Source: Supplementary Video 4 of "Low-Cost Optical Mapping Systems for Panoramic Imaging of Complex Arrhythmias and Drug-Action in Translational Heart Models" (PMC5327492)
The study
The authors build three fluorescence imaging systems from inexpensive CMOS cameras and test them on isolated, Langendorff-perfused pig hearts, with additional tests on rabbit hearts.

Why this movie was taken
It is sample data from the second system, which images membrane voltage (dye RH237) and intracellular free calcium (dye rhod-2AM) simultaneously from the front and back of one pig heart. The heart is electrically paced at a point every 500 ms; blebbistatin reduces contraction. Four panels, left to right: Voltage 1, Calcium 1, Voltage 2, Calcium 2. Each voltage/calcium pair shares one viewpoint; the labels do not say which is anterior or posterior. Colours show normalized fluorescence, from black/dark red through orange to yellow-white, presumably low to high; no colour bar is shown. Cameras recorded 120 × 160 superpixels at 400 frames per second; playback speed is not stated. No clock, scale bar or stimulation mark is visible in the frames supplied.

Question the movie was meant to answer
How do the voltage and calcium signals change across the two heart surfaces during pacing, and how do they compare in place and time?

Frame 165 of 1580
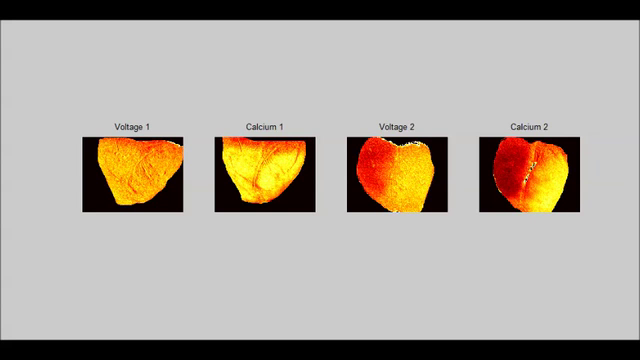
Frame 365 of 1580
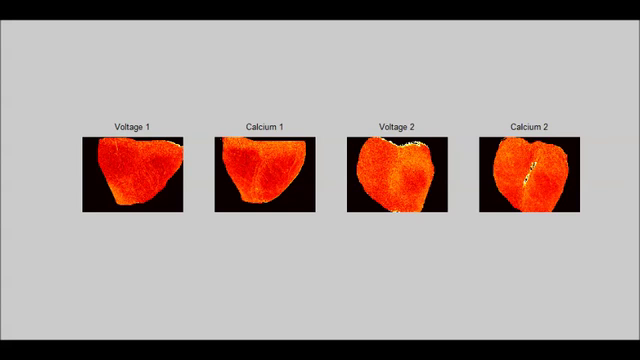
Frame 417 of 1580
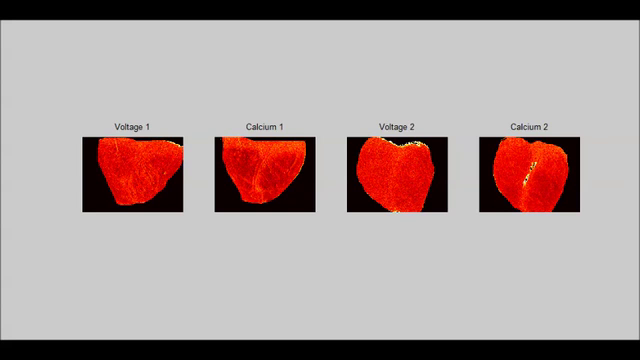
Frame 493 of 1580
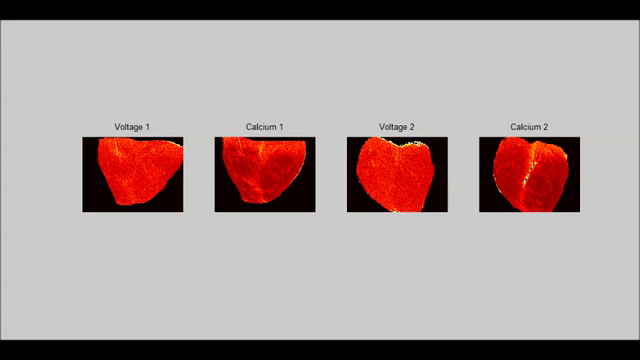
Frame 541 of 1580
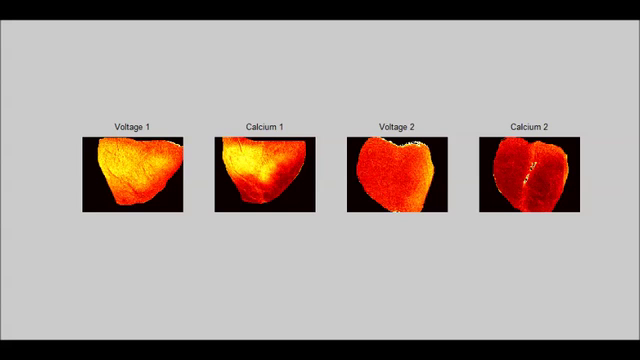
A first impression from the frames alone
A fixed island of early repolarization with no matching activation feature. RH237 falls first and deepest in the same compact patch in all four beats (frames 361-365, 766-769, 1153-1171, 1553-1577). The patch then disappears as its neighbours reach rest. The earlier notes give it about 270 ms of action potential, against about 290-315 ms around it. The adjacent lateral margin fires slightly earlier yet repolarizes later, so activation order does not explain the patch. A fixed local excess of repolarizing current (IKs, IKr or smaller L-type current) is my inference. Regional ischaemia with KATP opening, a temperature difference, or the patch's mid-surface position under uneven illumination and depth sampling could look the same. The gradient matters because, in other hearts, such local differences in recovery can create block after a premature beat.

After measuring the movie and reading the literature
A patch of pig heart recovers early
On the front of one paced pig heart, in all four filmed beats, a patch of left-ventricular surface about 2 cm across ended its electrical beat roughly 20 to 50 ms before the surrounding left-ventricular wall; the cause is untested.

What could not be tested comes first. The raw fluorescence is not supplied, so motion correction could not be run, and nothing here separates a tissue property from local perfusion, drug delivery or lamp warming.

The stimulus is on the posterior base of the left ventricle, and the wave crosses the anterior LV smoothly from its lateral edge (Fig. 6). Recovery does not follow it. In four of four beats a rounded patch in the middle of the anterior LV, about 2.3 cm across, returns to rest before the LV around it, and it holds its place within about 3 pixels. Action potential duration at 70% recovery rises from about 253 ms in the centre to 291 ms at 15-18 pixels, and the steepest fall shifts by about 40 ms. In the three complete beats the shallowest direction still differs by 26-29 ms, or 21-24 ms in the averaged map. The observation stands, with one limit: the right ventricle has equally short action potentials and recovers later only because it fires later.

Motion is the main worry. For tissue: stretching time by 11-16% turns the traces to the left and above into the patch trace with the same downstroke, and texture motion is greatest near 160 ms, not at 265 ms when the voltage deficit peaks. Against: the fit is weaker below and poor on the right, where motion distorts the plateau. The calcium signal is shorter in the same place (map correlation 0.82, or 0.93 after a small shift), but its deficit coincides with the voltage deficit, its downstroke times form no clean island, and the posterior calcium panel contains equally deep islands. Calcium is thus weak support. I put a real shorter action potential at about 75%.

Amplitude does not explain the patch (r = -0.19). Activation correlates modestly (r = -0.44), but the base fires within about 2 ms of the patch and lasts 53 ms longer. The same detector finds at most 10 ms in four other movies, so it is not a general habit of the imaging; nor is it reproduced.

A local excess of repolarizing current is one untested guess among several, and no premature beat was given, so a link to block is speculation. The paper has no recovery map, and its one anterior trace comes from the patch flank. Pig LV wedges already show differences of about 40 ms that activation does not explain, and pinacidil makes early regions. This is one unreported heart showing a known kind of heterogeneity.

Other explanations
1. Motion or illumination artefact makes the patch, about 17%. For: shared lamp and motion, simultaneous voltage and calcium deficits, dome-shaped lateral plateau, poor fits on the right and below. Against: closed smooth shape, time compression to the left and above, timing away from the main motion peak.
2. Amplitude or fat/signal quality, about 3%. For: patch lies in high-amplitude LV. Against: r = -0.19 with amplitude; amplitude-matched LV pixels still span 254-299 ms.
3. Activation order or electrotonic shortening, about 2%. For: LV APD70 falls with later activation, r = -0.44. Against: the base fires within about 2 ms of the patch and lasts 53 ms longer.
4. Rhod-2 light in the voltage band, about 2%. For: patch plateau sags earlier. Against: phase-3 slope matches the left and upper neighbours, not those below and right.
5. Display scaling or compression, about 1%. Against: repeated per-pixel normalised timing.
If the shortening is real, the cause is open (guesses, no test): perfusion, dye, drug or KATP effect about 45%; intrinsic IKs/IKr/ICaL difference about 35%; lamp or surface temperature about 20%. Normal amplitude and conduction argue against marked ischaemia (inference).

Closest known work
Nearest: PMC3792354 (opened in passages), optical APD maps of perfused pig LV wedges at 496 ms cycle. Same: heterogeneous epicardial APD80 (237.7-276.7 ms) poorly related to activation time. Differs: wedge; in its example the longest APD is mid-wall and the shortest near the pacing site; no closed island or calcium described in the passages read.
PMC7438571 (opened): pinacidil into the LAD of pig hearts makes locally early recovery. Same direction and region; differs: drug-made, electrode sock.
PMC8569864 (opened): pig hearts, LAD-region cooling or pinacidil; says some dispersion is normal. Differs: induced, coarse resolution.
PMC8417781 (opened): related low-cost system, APD90 maps in pig and rabbit; no island in the passages read; its figure was not seen.
PMC12048301 (listing only): local drug perfusion, pig RV.
Left as new: only the closed shape, in one untreated whole heart, with a weaker calcium counterpart.

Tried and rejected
Amplitude and activation as explanations. The island detector can be fooled: at the 50% level Calcium 2 gives 82-87 ms and Calcium 1 52-63 ms on grooves and vessels, and Voltage 1 gives 28-40 ms at x 42, y 24, as deep as the patch at that level (28-32 ms); the Voltage 1 spot shrinks to 8-14 ms at 70%, the Voltage 2 patch does not (26-29 ms). Calcium 1 at 70% still gives 18-20 ms. First time-compression script failed, rerun; a correlation returned NaN, redone in a check. S3's weaker 9 ms zone was not counted as a repeat.

